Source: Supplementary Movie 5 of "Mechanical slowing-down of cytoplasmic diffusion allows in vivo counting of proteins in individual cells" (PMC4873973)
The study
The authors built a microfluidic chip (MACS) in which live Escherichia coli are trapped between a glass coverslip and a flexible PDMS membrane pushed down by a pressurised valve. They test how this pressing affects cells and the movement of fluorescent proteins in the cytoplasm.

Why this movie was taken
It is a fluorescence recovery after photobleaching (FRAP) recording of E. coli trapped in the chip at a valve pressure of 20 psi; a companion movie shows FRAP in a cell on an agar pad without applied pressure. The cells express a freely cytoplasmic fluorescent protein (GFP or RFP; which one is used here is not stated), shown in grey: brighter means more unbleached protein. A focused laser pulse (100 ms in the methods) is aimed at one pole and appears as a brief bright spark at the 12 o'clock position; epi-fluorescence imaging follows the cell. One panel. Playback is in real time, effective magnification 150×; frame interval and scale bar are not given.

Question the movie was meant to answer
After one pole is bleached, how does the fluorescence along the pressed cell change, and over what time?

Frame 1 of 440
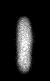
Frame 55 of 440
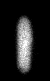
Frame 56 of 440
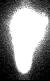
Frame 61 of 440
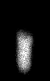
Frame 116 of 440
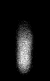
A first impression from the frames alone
Crosswise mixing keeps pace with lengthwise mixing, so the slowing appears isotropic. At frame 61 the boundary is uneven: intact protein reaches closer to the pole along one flank than the other. The unevenness is still visible at frame 63 and mostly gone by 76. Diffusion time scales with distance squared, and the cell is nearly four times as long as wide, so a lengthwise time of about 290 frames predicts a crosswise time of roughly 20 frames. The notes saw the slant vanish in 10–15 frames. This accidental tilt is an internal control. A lengthwise bottleneck, such as a nucleoid plug or partial septum, would slow axial exchange without slowing crosswise exchange, and the rough agreement argues against it. The slow property is probably the local cytoplasm itself. Noise and few sampled frames keep confidence moderate to low.

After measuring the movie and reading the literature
Pressed bacterium: a slanted bleach edge levels out
In the one squeezed E. coli cell filmed, an accidentally slanted bleach edge levelled out within about 20 frames, which indicates that protein moves across the cell as well as along it, but the ratio of the two speeds cannot be pinned down from this movie.

This rests on one cell and one bleach event (1 of 1 pressed-cell movie); no replicate exists and the agar movie cannot test it. The decisive test, bleaching one long side, cannot be run here. Whole-image diffusion fits came out against a firm conclusion: depending on the assumed black-level clipping, best crosswise diffusivity runs from about 2 px2/frame down to zero.

The observation itself is sound. After the pulse, intact protein reached 3-4 pixels nearer the pole on the left flank than on the right. The front slope was about 0.25 in frames 61-62 against a null scatter of 0.028, roughly 0.05-0.10 at 73-76, and about zero by 86-90.

The first reader proposed comparing flanks at fixed rows. That is unsafe, since lengthwise blurring alone shrinks the difference. The tilt of the half-height contour is better: in simulations inside this cell's outline it persists without crosswise movement, whatever clipping is assumed, while the measured tilt disappears. I therefore think crosswise movement is present (about 90%), although some high-clip image fits prefer none, several of them by flattening the slant that is visible at the start.

The rate is not settled. Lengthwise front broadening gives 0.95 px2/frame. Equal diffusivities predict a 20-frame decay, a twofold faster crosswise rate 10, a half rate 43. The measured 9.9±1.1 frames suggests two, but the slope then reverses to about -0.06 after frame 90, which no modelled ratio gives and which a shift of about 0.1 pixel could largely produce. Freeing the baseline moves the decay to 21-23 frames over longer windows, the isotropic value. I put about 60% on equality within a factor of two. 'Keeps pace' is thus compatible with the data, not shown.

The argument against a lengthwise plug is weak as stated: mixing across one row says nothing of a barrier elsewhere. Comparing scales is better. Whole-cell recovery fits 0.69-0.73 and early local spreading 0.86-0.95. This deficit of 20-25% speaks against a strong barrier but leaves room for a mild one. Crowding as the cause of slowing is untested here.

The source paper measures lengthwise diffusion only, speculates on crowding, and shows the uneven edge in Figure 2d without comment. The nearest later work, on particles in compressed E. coli, also disfavours nucleoid blocking but does not separate axes in the passages I read. Two-axis tracking exists for aggregates in unpressed cells. What remains new is small: a rough crosswise readout in one pressed cell.

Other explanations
(1) No crosswise movement, lengthwise blur only: fixed-row flank differences would still shrink (so the reader's proposed check is unsafe), but the contour would stay tilted. Against rejection: some high-clip whole-image fits prefer Dx=0. About 5-10%. (2) Crosswise truly about twofold or more faster: favoured by tau 10 and low-clip fits; contradicted by high-clip fits and free-baseline decay; about 20%. (3) Crosswise less than half as fast: favoured only by high-clip fits; contour decay would be at least 40 frames; about 15%. (4) Strong lengthwise plug or septum: whole-cell D 0.69-0.73 against early local D 0.86-0.95 at clip 10-20, a 20-25% deficit, so no strong barrier but a mild one is possible; crosswise mixing at one row cannot exclude a plug elsewhere. (5) Afterglow or display artefact at frame 61: total intensity already steady at 20.5-20.9, slope falls smoothly; about 5%. (6) Cell shift: 0.1 px changes slope only 0.02-0.05, too little for the initial slant, enough for much or all of the late reversal.

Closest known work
Nearest: PMC4873973 (source, opened): same movie, same slowing and crowding idea; lengthwise D only. Next: PMC6200837 (opened by passages): E. coli compressed by microvalve, particle MSD falls almost tenfold, exponent unchanged, authors tend to exclude blocking by a deformed nucleoid; displacements taken along a camera axis in randomly oriented cells, no long/short-axis comparison in passages read; larger particles. PMC3636022 (opened by passages): aggregates tracked separately on long and short axes, unpressed cells. PMC9810338 (opened by passages): FRAP and FCS agree in unpressed E. coli. PMC3182251 (opened by passages): GFP FRAP under osmotic upshift, long-axis profile only. PMC9374337, PMC10513214, PMC11055878 opened but direction words did not match. Left as new: only a rough crosswise readout for free protein in one pressed cell, with the ratio unresolved.

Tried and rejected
Fixed-row flank difference: 0.118 to 0.005, but it falls under pure axial blur. Column totals: difference 0.02-0.035, too small. First 2D fit with carried-over starts: possible local minima; repeated as profiles and with a flexible starting front, both still clip-dependent, so whole-image fits are not used for the ratio. 1D fit without clipping: D 0.53-0.62 with systematic residuals, replaced by the clipped model. Free-baseline exponential: poorly constrained. Agar centroid test: confounded by cell axis.

